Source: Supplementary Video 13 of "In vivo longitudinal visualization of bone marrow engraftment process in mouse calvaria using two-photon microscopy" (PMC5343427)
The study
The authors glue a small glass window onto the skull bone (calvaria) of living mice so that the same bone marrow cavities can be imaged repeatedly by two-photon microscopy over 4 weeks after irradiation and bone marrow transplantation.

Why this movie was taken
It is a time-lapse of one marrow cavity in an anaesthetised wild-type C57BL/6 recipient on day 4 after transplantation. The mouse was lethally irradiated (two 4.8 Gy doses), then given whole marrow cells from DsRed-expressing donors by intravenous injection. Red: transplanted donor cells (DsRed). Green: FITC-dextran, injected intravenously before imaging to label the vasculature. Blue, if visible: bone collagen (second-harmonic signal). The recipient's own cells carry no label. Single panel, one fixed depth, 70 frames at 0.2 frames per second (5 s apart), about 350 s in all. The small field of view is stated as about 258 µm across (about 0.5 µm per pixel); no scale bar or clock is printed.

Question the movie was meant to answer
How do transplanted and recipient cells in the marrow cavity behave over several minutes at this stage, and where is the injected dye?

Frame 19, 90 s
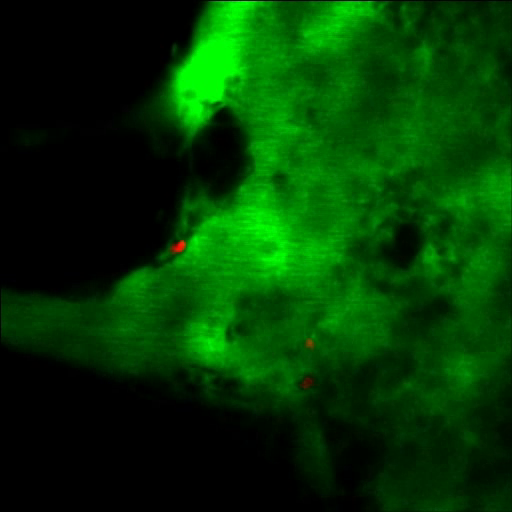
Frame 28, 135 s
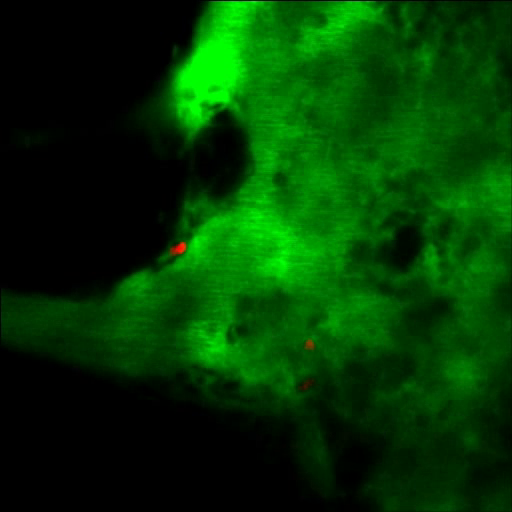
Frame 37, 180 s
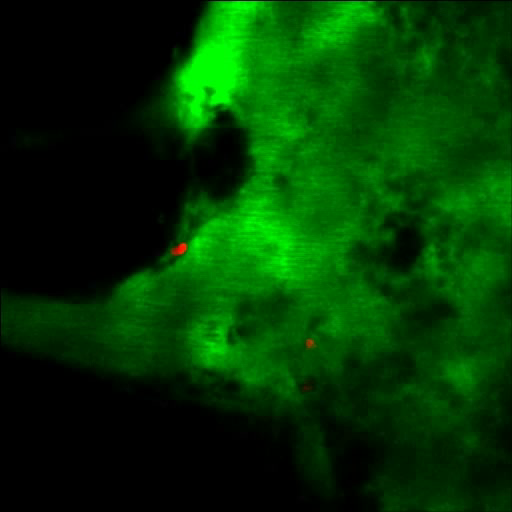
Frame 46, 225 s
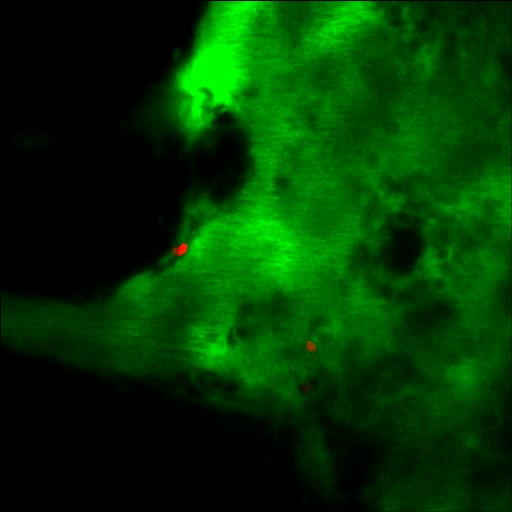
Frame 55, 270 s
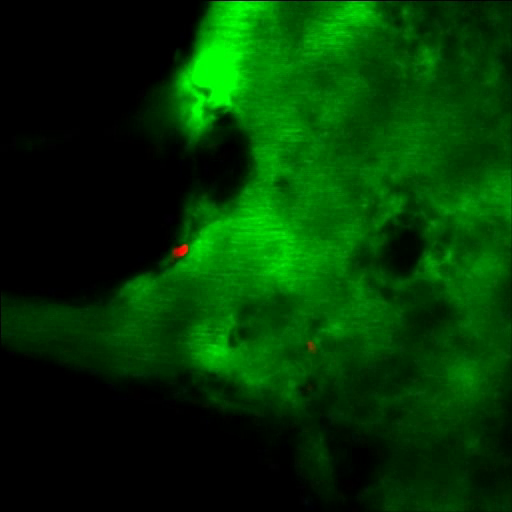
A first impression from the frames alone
One unlabelled cell appears to cross the dextran pool amoeboid-fashion: it enters, pauses in a hook shape, stretches, pulls in its rear and leaves toward bone. Seen: a cell-sized gap moves about 10 µm into the pool at 90–135 s, lengthens from about 165 s and is a curved hook at 200–250 s. By 270 s it is a thin oblique gap. At 300–315 s it is compact again at the bone-facing edge, and it is lost by 345 s. Established: stretching, rear retraction and speeds near 10 µm/min are typical of crawling leukocytes. Inference: an unlabelled, probably recipient, leukocyte patrols or exits through a dye-rich space four days after lethal irradiation, when such cells should be scarce. Its path ends toward bone, and the study's day-9 movie seems to show a bone canal joining this pool, so it could be using a marrow–bone passage. The hook forms while a second gap lies close by, so brief contact between two cells is possible.

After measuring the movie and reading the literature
Unlabelled cell crawls stepwise through leaked dye
In one movie, four days after irradiation and transplant, a single unlabelled cell seen as a hole in bright dye at the bone edge stretches, pauses in a hook shape, pulls in its rear and moves on like a crawling white blood cell; its type, its origin and where it goes are not shown.

Four days after lethal irradiation, injected dextran fills much of this marrow cavity and unlabelled cells appear as holes. In the brightest pool, at the bone edge, one hole was said to enter, pause as a hook, stretch, retract and leave. For this one hole in one movie the sequence is really in the pixels.

Every frame shows it and a kymograph follows it without a break. The body sits at the marrow-side rim until about 100 s, sends a thin bridge into the pool and is compact inside it by 140 s. It bends into a hook that is nearly still from 200 to 255 s, then elongates to 12-14 µm. Between 300 and 305 s its rear edge jumps 5 µm in one frame and it is compact again. Front speeds in bursts are 12-21 µm/min; net displacement is about 21 µm. Tissue drift runs the opposite way and a neighbouring gap shifts only about 3 px in 110 s.

An actively crawling, leukocyte-like cell is the best explanation, at about 80%. No z-stack or reporter exists to prove it. Several measurements count against a simple reading: apparent area is not conserved, focus changes slowly, the pool edge retreats, the dye is clipped, and the hook's stem touches a fixed projection. A fixed strand re-cut by focus drift fits the pulsed motion poorly.

On day 9 in the same cavity one labelled donor cell lengthens from about 11 to 18-21 µm and loses its rear. It shows that such stretching happens here, but it runs into another red object, so it is not a clean repeat. No second dark-gap example was found in four other time-lapse movies, which were checked incompletely.

Exit through the bone canal is not shown. The hole moves away from the canal flare, 20-35 µm off, though the flare blends into the pool without a sharp mouth. Its loss is a merge with a retreating dark margin. Recipient origin is likely but untested, since donor mice also have some cells without visible DsRed.

Fig 4a follows two other unlabelled cells in this movie; this one is not mentioned, while shape-changing migration is reported for day 9. Unlabelled cells migrating in leaked dextran are known from PMC8341626. What is left is one clear instance of ordinary crawling in an uncommon setting, of low interest until the cell is identified.

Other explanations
1. Fixed oblique strand or fold re-sectioned by focus drift (about 8%). For: slow focal change is real, edge recedes, area changes. Against: motion is pulsed while drift is gradual; gap is isolated on all sides at 140-165 s; a neighbouring gap barely shifts. No z-stack, so not excluded.

2. More than one object. Whole track is two cells handed over: about 8%. Hook includes a foot of a wall cell: about 20% (compatible with the best explanation). For: stem joined to a fixed projection; area not conserved. Against: kymograph continuous through both steps.

3. Display clipping or compression: about 2%. For: clipped pool, periodic compression. Against: key steps are off that pattern and persist for many frames.

4. Passive carriage by flow: about 2%. For: the paper reports other unlabelled cells going with flow in this movie. Against: minute-long pauses, a turn, reshaping.

Separate question, origin: an unlabelled donor cell rather than a recipient cell, about 10-15%, untested.

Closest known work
PMC8341626 (opened by passages), nearest: marrow imaged with leaked dextran as negative contrast; unlabelled cells roll, cross vessel walls and migrate between cells. Same: unlabelled marrow cells as moving holes in dextran, two-photon. Left as new: only one instance with resolved bridge, pause and rear retraction on day 4 after lethal irradiation and transplant; no such setting in the passages read.

PMC5343427 (source, opened): unlabelled recipient cells moving on day 4, shape-changing migrating cells on day 9.

PMC7683517 (review, opened by passages): neutrophils up to 5 µm/min in mobilised marrow, 7.8 ± 2.5 µm/min in skin, about 13 µm/min for cells moving from skin to nodes; elongated crawling in capillaries. Labelled cells, no irradiation; my burst speeds (12-21 µm/min) are peak front speeds, so not directly comparable.

Searches on recipient cells surviving irradiation gave no imaging match by title or abstract; PMC10580113 (not opened) is on recipient T-cell survival.

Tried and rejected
Area conservation as proof of one cell: came out against, and is confounded. Canal exit: not supported; distances and their limits in a check. Lateral drift as cause: rejected by direction. Day-9 cell as a clean full repeat: downgraded, because it merges with a second red blob, and automatic tracking broke when it stretched. Red-cell boxes in checks and the red-cell value printed in a check used wrong coordinates; a check replaces them. Oval registration in a check gave almost no shift, against 5.6-7.7 px for the red cell, and was not used.

